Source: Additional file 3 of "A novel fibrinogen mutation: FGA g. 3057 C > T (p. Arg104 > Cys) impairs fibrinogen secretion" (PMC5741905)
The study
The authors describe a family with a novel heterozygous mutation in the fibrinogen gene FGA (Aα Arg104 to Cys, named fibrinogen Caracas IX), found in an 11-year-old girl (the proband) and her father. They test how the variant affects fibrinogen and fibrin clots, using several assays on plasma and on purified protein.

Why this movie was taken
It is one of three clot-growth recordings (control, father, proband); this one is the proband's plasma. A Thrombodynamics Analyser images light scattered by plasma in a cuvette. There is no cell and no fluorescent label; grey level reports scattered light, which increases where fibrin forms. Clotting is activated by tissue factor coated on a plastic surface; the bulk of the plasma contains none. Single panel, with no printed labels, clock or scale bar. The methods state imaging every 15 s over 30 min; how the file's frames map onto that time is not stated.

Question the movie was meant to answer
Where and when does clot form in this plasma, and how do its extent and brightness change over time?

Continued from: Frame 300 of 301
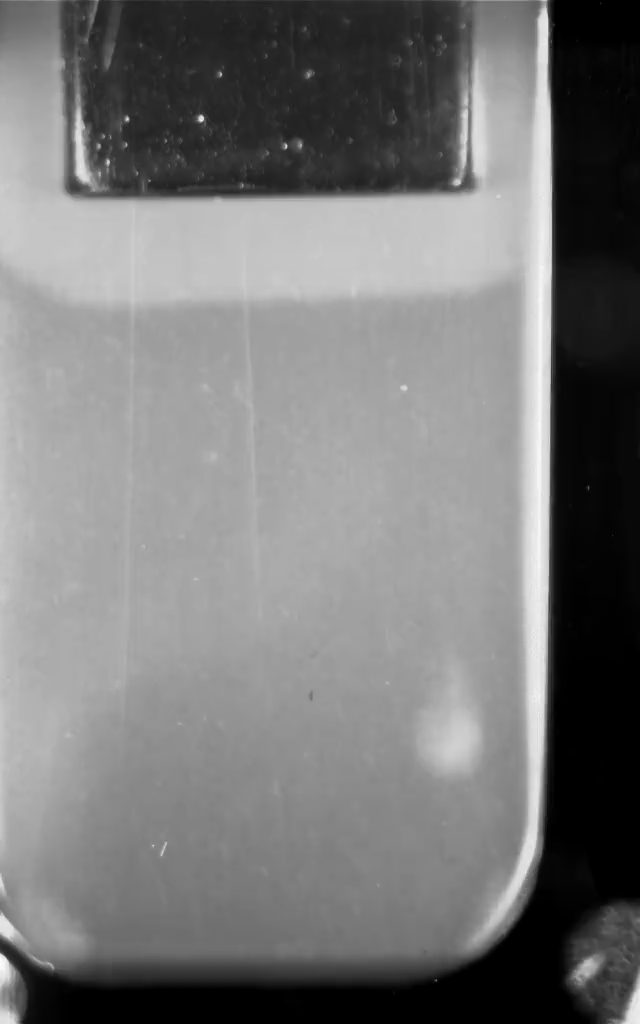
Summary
Tissue factor on the insert probably starts factor Xa and thrombin production. Thrombin then converts the proband's fibrinogen, presumably a mixture of normal and Aα Arg104Cys chains, into fibrin that scatters light. The plasma is liquid at frame 1. Fibrin first lines the insert around frames 10-12 and is a distinct band by frame 20. The band widens by about 70% between frames 39 and 77 and by another third by frame 115. Its advance then slows gradually and never stops: the front moves about half as fast in frames 230-300 as in frames 39-77, slightly less slowing than diffusion alone would give. Inhibitors such as antithrombin probably limit the spread, while feedback through factors XIa and IXa-VIIIa may sustain it; the movie measures none of these. The clot ends as a continuous gel around the insert, without visible lysis. A separate hazy body far from the activator grows throughout, probably a small spontaneous clot. Plasma ahead of the main front still carries drifting specks, so it is probably ungelled. Other thrombodynamics studies image every 6 s for 30 min (PMC7764115, PMC6532853), which would give this file's 301 frames; onset would then fall near 1 min. The stated 15 s interval does not fit 301 frames in 30 min.

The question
The movie answers this well for extent and partly for brightness. The main clot forms only from the activator: frame 1 has none, frame 39 a narrow band, and frames 115, 230 and 300 an ever wider one. Below the insert the final band is about a quarter of the insert's width, having grown by almost nine-tenths since frame 115. Brightness beside the insert rises steeply to about frame 30, then creeps up by about a third by frame 249; some of that creep is probably stray light, because the insert also brightens. A step at frame 251 occurs in all three recordings and comes from the file, and later brightness inside the clot cannot be judged. In the control, scattering begins by about frame 4 and the final width is the same; the father's clot starts at about frame 10 and ends some 7% wider. This proband's plasma therefore may start later but extends a clot about as far. The family's clots add less scattering over background than the control's, but their plasma is much brighter before clotting and the recordings are not calibrated, so this cannot be assigned to the mutation.

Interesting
1. The front keeps advancing late, slowing a little less than pure diffusion predicts. In normal plasma, thrombin spreads by re-activating the cascade ahead of the clot (PMC12758956). Confidence is high for the pace and low for the cause. Contact activation on plastic is less likely if the assay's usual corn trypsin inhibitor was present (PMC7764115). Factor XI-blocking antibody and a fluorogenic thrombin substrate would test the mechanism.

2. A distant hazy body drifts until about frame 191, then stays nearly still while its total scattering triples by frame 300 and it sends a plume toward the insert. Growth in place favours a spontaneous clot, which other work attributes mainly to circulating factors IXa and XIa with procoagulant microparticles (PMC3909194); an aggregate gathering fibrin is the main alternative. A similar patch grows in the father's plasma and a long streak in the control's, so it is not specific to the proband. Filtered plasma, hirudin and labelled fibrinogen would help.

3. New fibrin scatters almost as strongly as older fibrin, so fibres may approach their final thickness soon after forming. Confidence is moderate for this and low for any link to the new cysteine. Calibrated scattering profiles from all three plasmas, with confocal or electron microscopy at matched depths, would test it; purified fibrinogen at equal concentration would separate structure from amount.

